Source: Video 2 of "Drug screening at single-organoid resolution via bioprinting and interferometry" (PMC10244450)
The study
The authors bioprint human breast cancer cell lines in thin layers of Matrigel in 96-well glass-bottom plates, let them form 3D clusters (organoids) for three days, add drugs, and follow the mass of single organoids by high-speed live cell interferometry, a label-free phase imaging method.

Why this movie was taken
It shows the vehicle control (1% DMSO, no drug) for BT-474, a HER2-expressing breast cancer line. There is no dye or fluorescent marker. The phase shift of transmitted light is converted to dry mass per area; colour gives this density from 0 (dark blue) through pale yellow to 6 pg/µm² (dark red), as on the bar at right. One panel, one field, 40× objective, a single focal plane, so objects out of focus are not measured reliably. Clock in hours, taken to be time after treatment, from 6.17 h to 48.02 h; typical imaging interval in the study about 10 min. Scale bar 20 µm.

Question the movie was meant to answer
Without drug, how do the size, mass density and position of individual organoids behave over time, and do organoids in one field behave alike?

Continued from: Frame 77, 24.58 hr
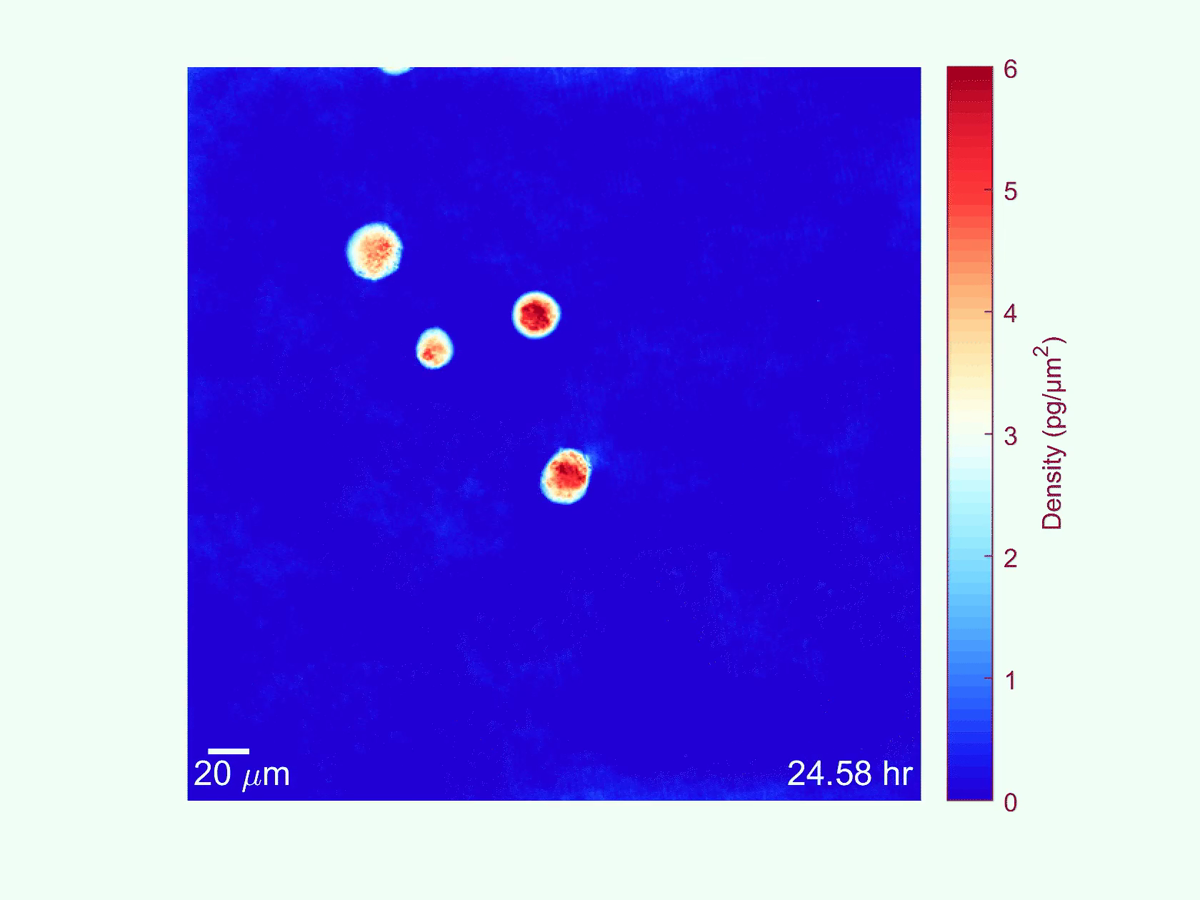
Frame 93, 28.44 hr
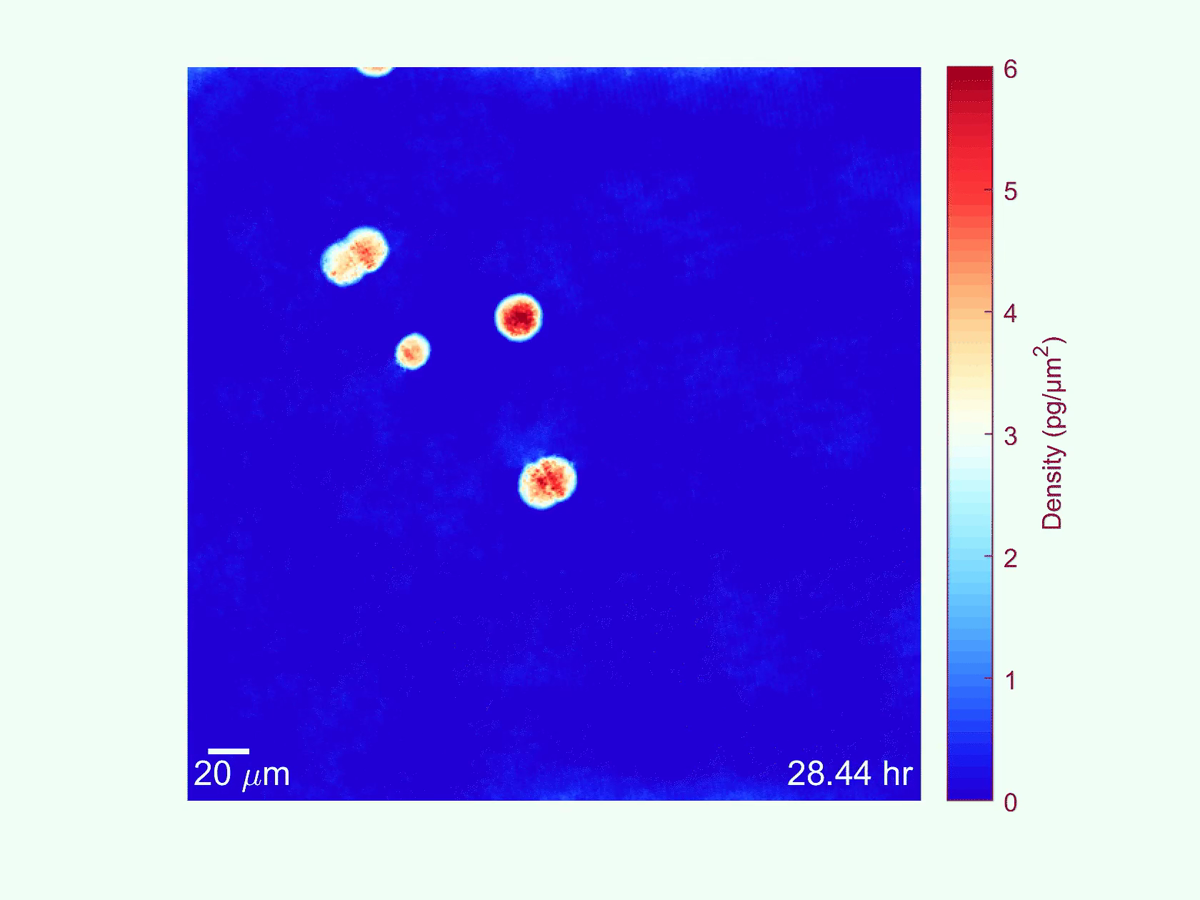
The widest organoid divides. It is still an unfurrowed sphere about 27 µm across at 25.06 h, and 14 minutes later it is two rounded lobes with a narrow junction. Each is about 20–21 µm wide and holds about half the mass, roughly 1,050 and 970 pg, with the total hardly changed. That is what halving one sphere gives, whereas a doublet turning side-on would have looked narrower beforehand. Mitotic chromosomes are not resolved, but an actomyosin ring probably made the cut. By about 26 h the daughters have flattened together, probably as rounding relaxed and E-cadherin contacts grew; the pair then lengthens again, from 33 to nearly 36 µm, and the cleft deepens. So this organoid was probably a single large cell, and its off-centre dense region may have been its nucleus.

The formerly two-lobed organoid turns its long axis by about 30° and shows a seam with shallow notches from 27.24 h, which strengthens the turning-doublet reading.

The smallest keeps blebbing until about 27 h, then smooths. It narrows to about 16 µm in a pale, fringed frame and recovers partly, ending near 17.2 µm. Modest mass loss is possible; death is not established. The densest sphere stays smooth and round, so neighbours clearly differ even without drug.

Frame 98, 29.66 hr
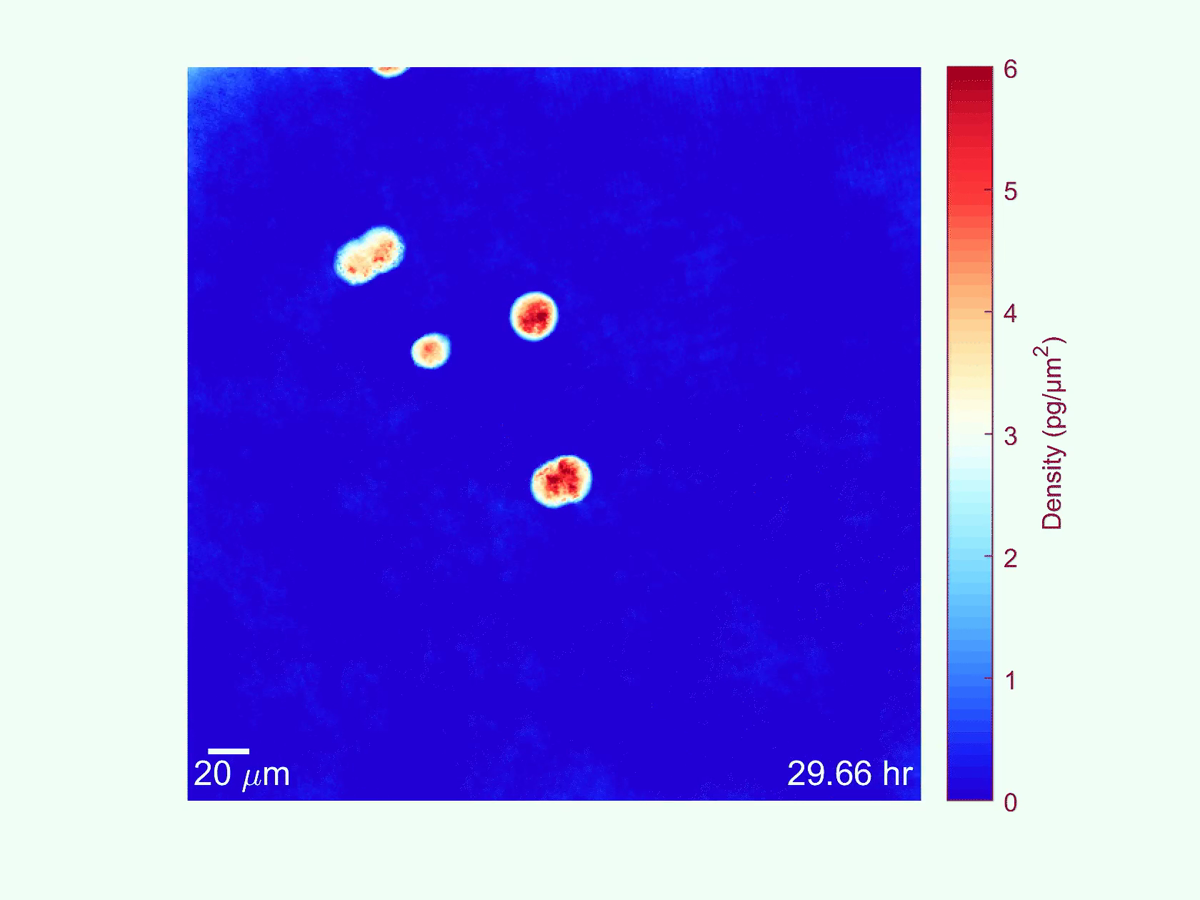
The daughters of the recent division stay together as an adherent pair, neither separating nor rounding up into one sphere, probably held by E-cadherin contacts at their shared cleft. Both pale to about 3–3.5 pg/µm² by 29.16 h, then each regains a patch near 4–4.5 by 29.66 h. One patch per daughter would suit re-formed interphase nuclei, but nuclei are not resolved, and so quick a reversal points to rearrangement or focus rather than loss and resynthesis of protein.

The formerly two-lobed organoid keeps its length near 28 µm while its notches sharpen and dense regions above 5 pg/µm² settle on both sides of the seam. This favours two or more cells shifting against one another; no new division is shown.

The smallest organoid has a smoother outline than before and shows no further narrowing, so its apparent mass loss is not progressing. The densest sphere stays above 5. Organoid spacing hardly changes, so the common shift is drift.

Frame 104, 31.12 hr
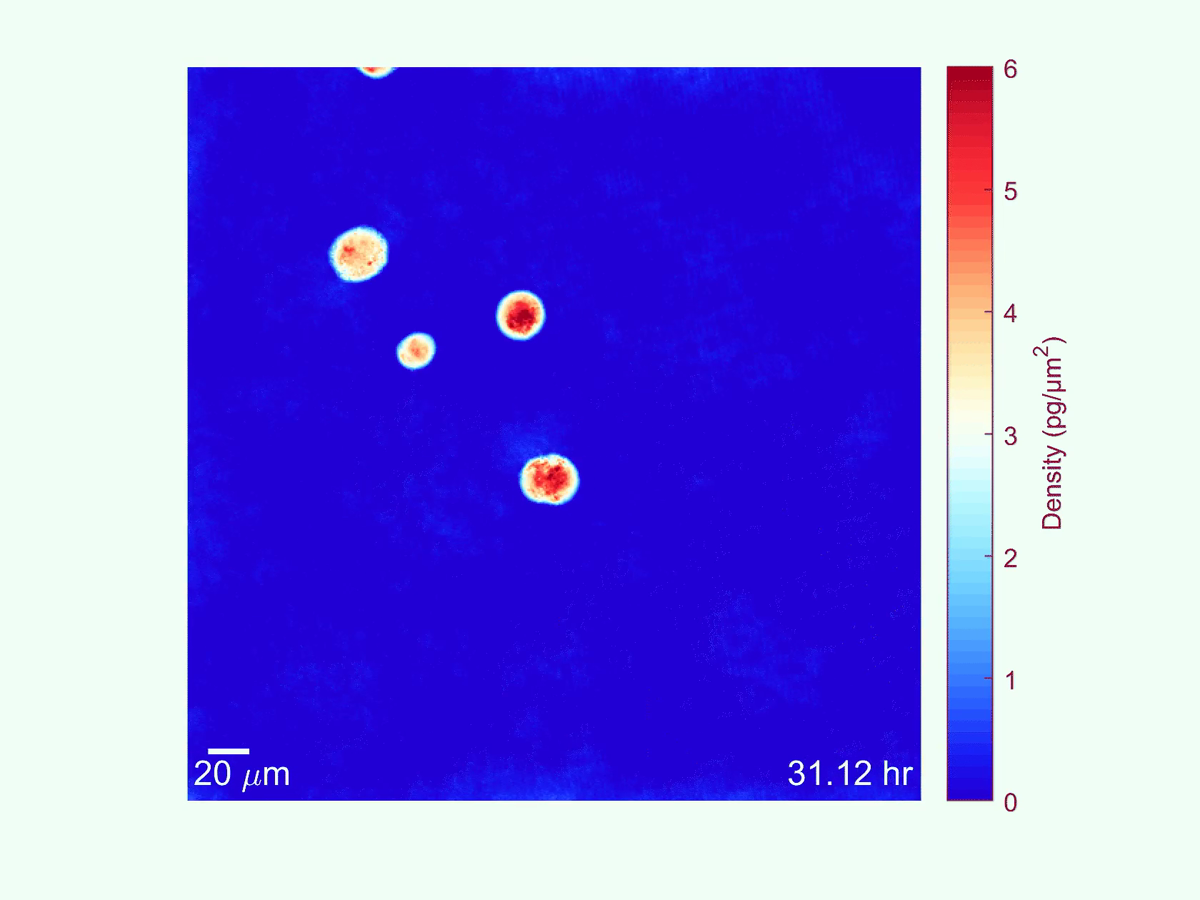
The paired organoid compacts into one round body, overturning my last note's view that the two lobes would not round up together. The cleft fills, giving a smooth oval by 30.15 h and a near-sphere by 30.40 h, which then persists. Length falls from about 36 to 29 µm while width grows from about 22 to 26 µm at a similar 3.5–4 pg/µm². Turning end-on should have left a narrower, denser disc, so widening cell contact, probably through E-cadherin and cortical tension, fits better. Furrow regression to a binucleate cell is possible, since internal membranes are not resolved. A sphere can evidently hide two lobes, so the earlier split could in principle have been a compact doublet loosening. But that split went from an unfurrowed sphere to two nearly separate, equal spheres within 15 minutes, faster than this rounding, so division remains the better reading.

The other doublet loses its sharp notches and continues its slow turn by about 20°. The densest sphere's centre rises modestly above 5.5, and the smallest organoid keeps its size near 4 pg/µm², without further decline.

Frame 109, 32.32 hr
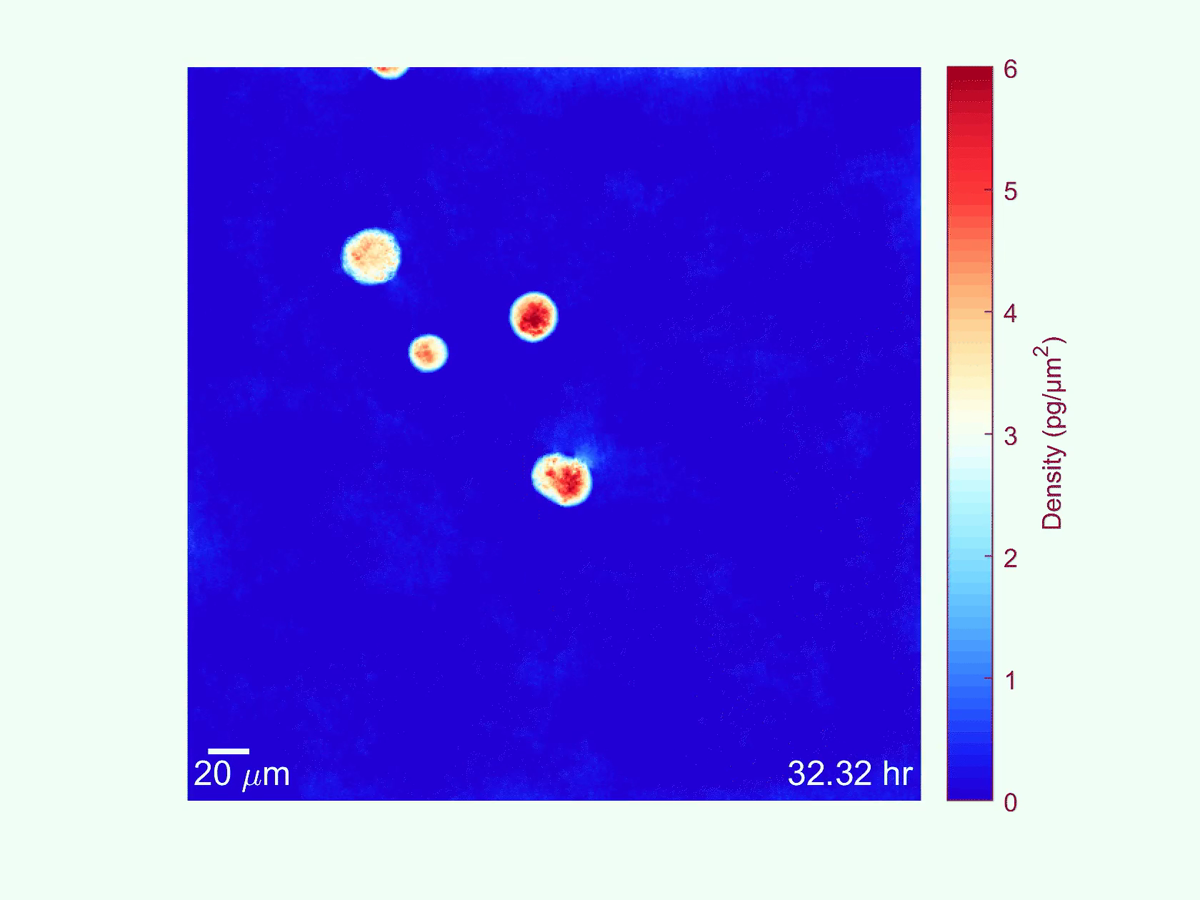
The doublet is shifting its two cells or lobes against each other again, while the other organoids mostly hold their form. Its long axis tilts over about half an hour, and by 32.08 h a broad dense centre above 5.5 pg/µm² spans both lobes. A quarter of an hour later a notch is clear on one flank, with the mass concentrated in one lobe and the other much paler. Cells sliding or rolling under cortical tension while E-cadherin holds them together would fit. The fan beside the notch is probably phase error, which may exaggerate both the notch and the paling, so neither mass loss nor division is shown.

The paired organoid stays round and about 28 µm across, and its local dense patch gives way to a nearly even 3.5–4 pg/µm². Persistence for over an hour and a half supports stable compaction, though internal boundaries remain unresolved. The densest sphere keeps its centre above 5.5. The smallest organoid's patch only fluctuates, with no further narrowing or marked blebbing.

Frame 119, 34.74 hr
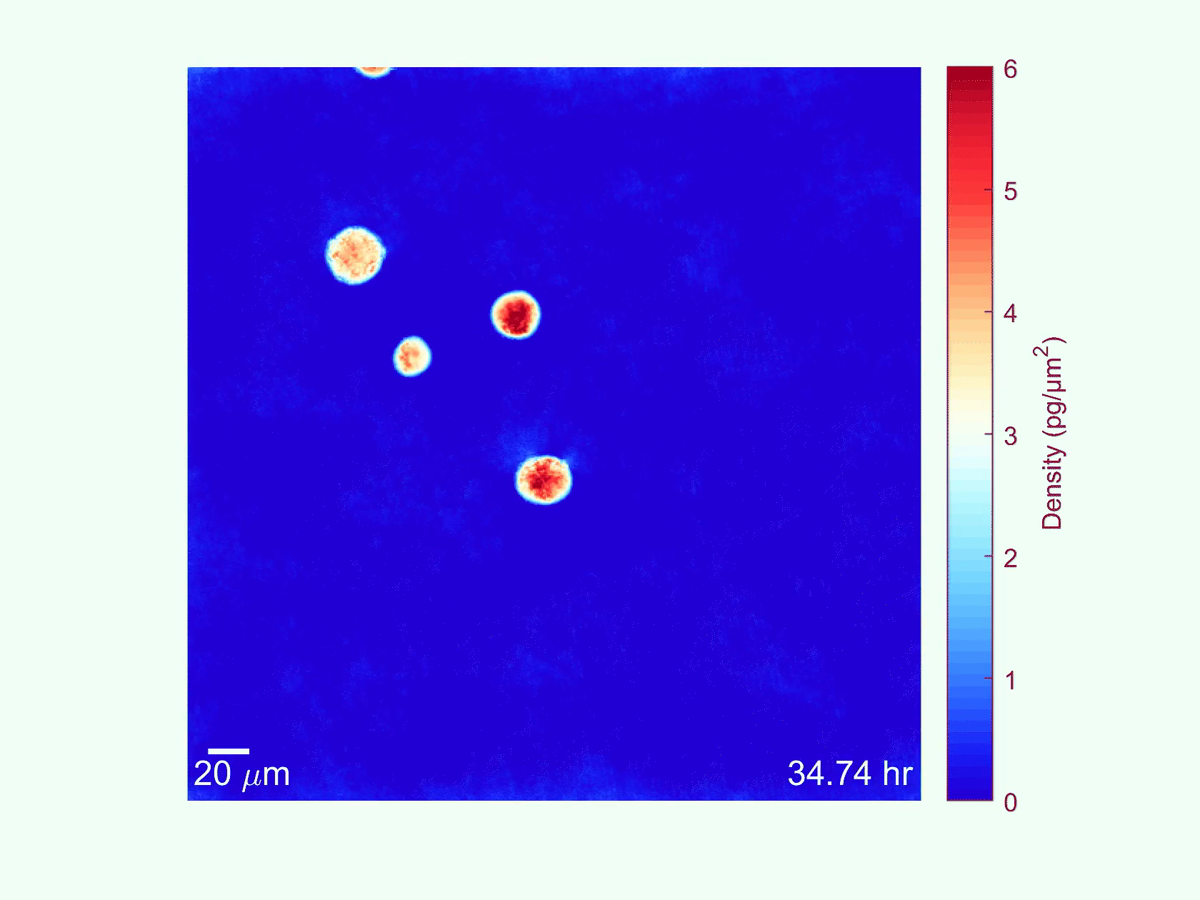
The doublet compacts again, pulling its two lobes back into one body. Its notch shrinks by 32.81 h and is nearly gone by 33.06 h; the organoid then stays a smooth oval, now about 25 by 28 µm. Dense material above 5 pg/µm² returns across the middle and the pale lobe disappears, so that paling was not lasting mass loss. Loosening and re-compacting without separation fits E-cadherin contacts remodelled by fluctuating cortical tension, though rolling of the pair could contribute.

The smallest organoid becomes active again: it elongates by 33.54 h, turns irregular, then lengthens roughly at right angles by 34.26 h while shifting about 3 µm from its neighbours. Cortical contraction with slight motility is likely; turning of an uneven cell is possible.

The densest sphere keeps its centre above 5.5 and has reached about 24 µm, against 20.6 µm at the start. A gain in width with no fall in density, sustained over 28 hours, is hard to explain without biosynthesis. The paired organoid briefly reaches 4–4.5 and falls back, still round, which supports stable compaction.

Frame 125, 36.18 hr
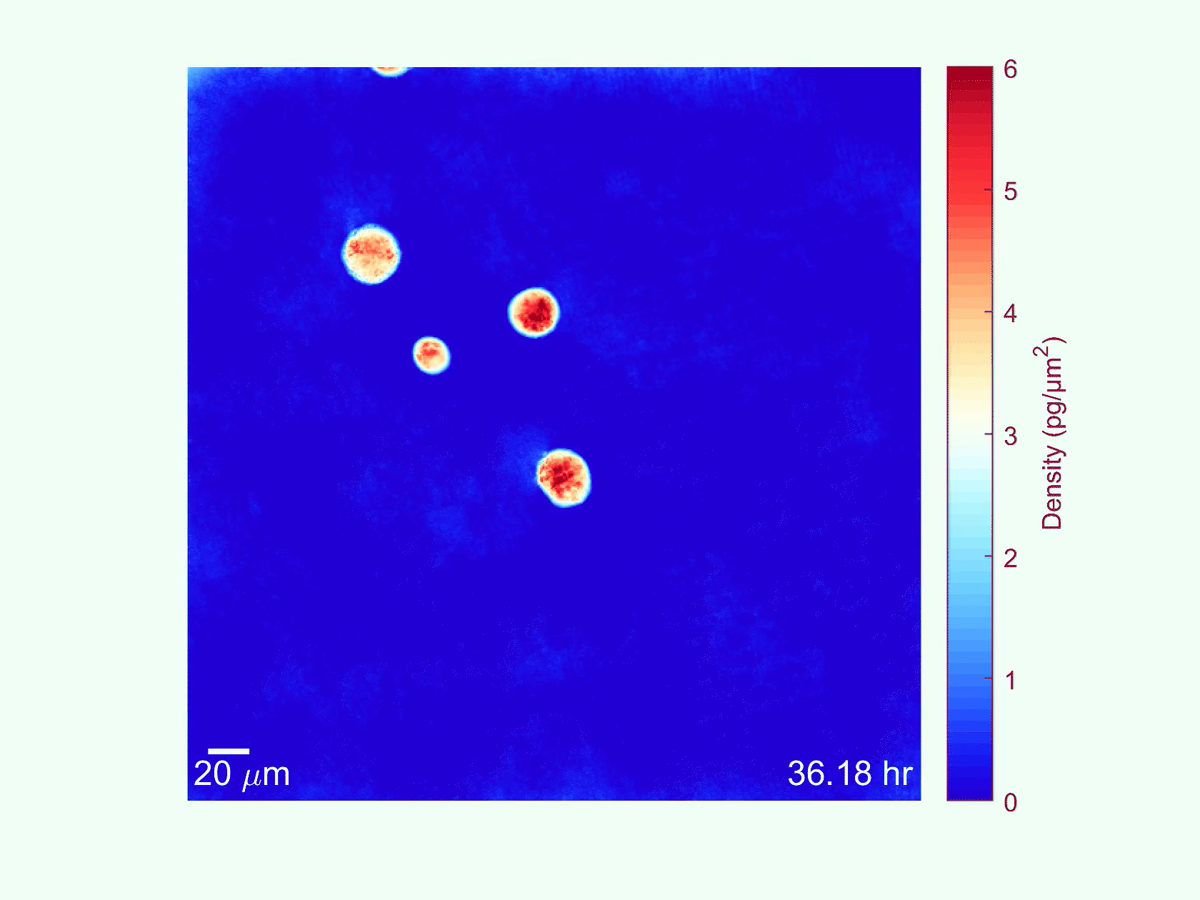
The doublet is probably rotating as an adherent unit. Its long axis swings in one direction from lying crosswise, through an oblique tilt by 35.22 h and upright by 35.46 h, to well past upright by 36.18 h, roughly 120° in 1.4 hours. This reverses and far outpaces its earlier slow turn, which ran the other way by about 90° between 24 and 33 h. The notch on its flank travels the same way, which favours real turning over one lobe swelling and another shrinking. In other breast acini, actomyosin and integrin traction on laminin, coordinated through E-cadherin, drive such rotation; here lobes rolling around each other, or passive turning in softened gel, remain possible. Its centre does not travel relative to neighbours, so turning is not producing migration.

The smallest organoid rounds up again to about 18 µm, and its dense cap moves some 40° around the edge while keeping its pattern, so this cell may be starting to rotate too. The paired organoid's interior flickers between about 3.5 and 4.5 pg/µm² without losing its round form, too fast for protein turnover. The densest sphere holds above 5.5. No organoid visibly divides.

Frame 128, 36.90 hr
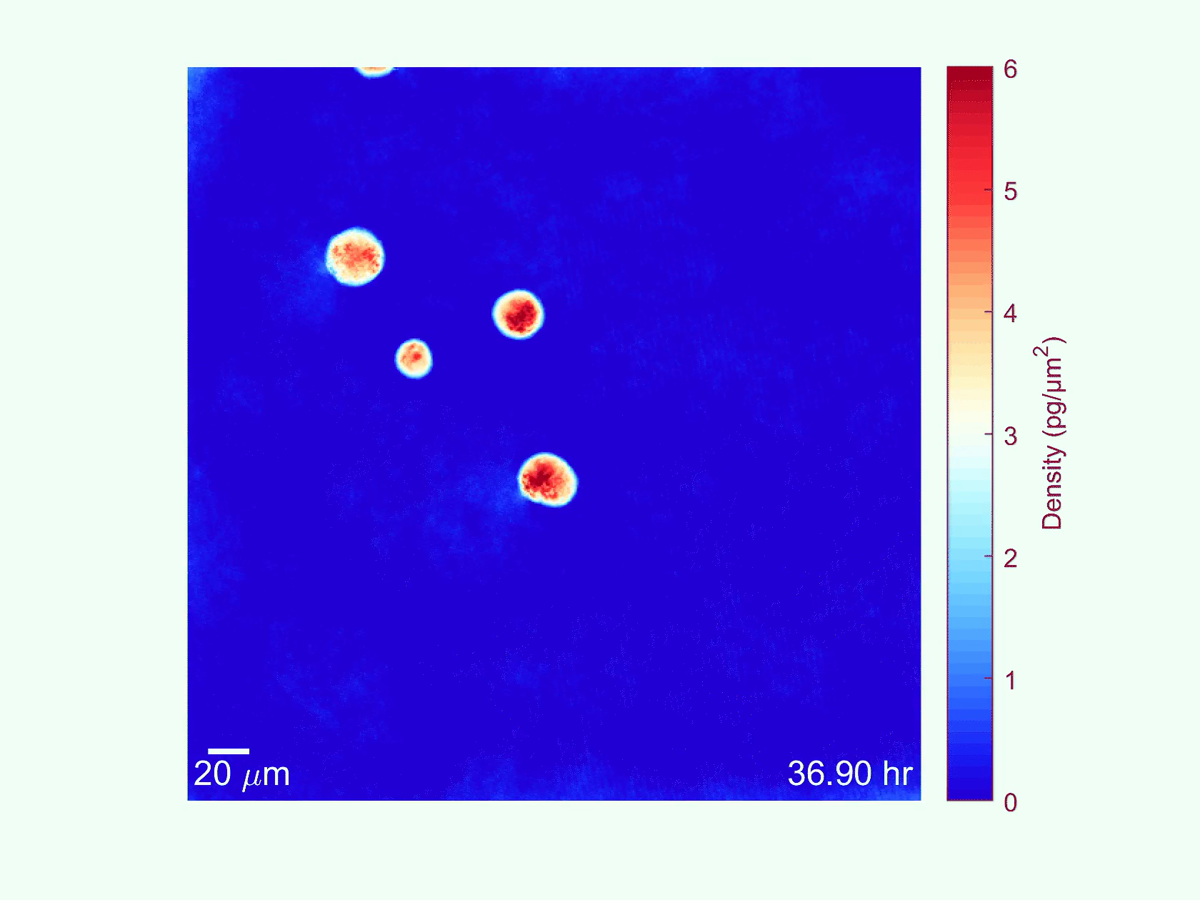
The doublet keeps turning as an adherent unit, in the same direction as before but more slowly. Its long axis swings by roughly 30° in 0.7 hours, toward crosswise again, which brings the whole turn to about 150°. The shallow notch travels with it around the flank, and its length stays near 28 µm. A landmark moving along with the axis supports real rotation over one lobe swelling. Active turning by cortical actomyosin, with E-cadherin coupling the cells and integrins gripping laminin, remains probable, although its nearly round outline makes the angle approximate. Mass above 5.5 pg/µm² gathers in one lobe while the other stays paler, so the cells may also be sliding past each other.

The paired organoid pales to about 3.5 pg/µm² at 36.42 h and recovers to 4–4.5 within 15 minutes, while the smallest loses and partly regains its dense patch. Neither changes diameter clearly, so rearrangement or focus is likelier than lost mass. The densest sphere is steady, and spacing barely changes, so no organoid is migrating.

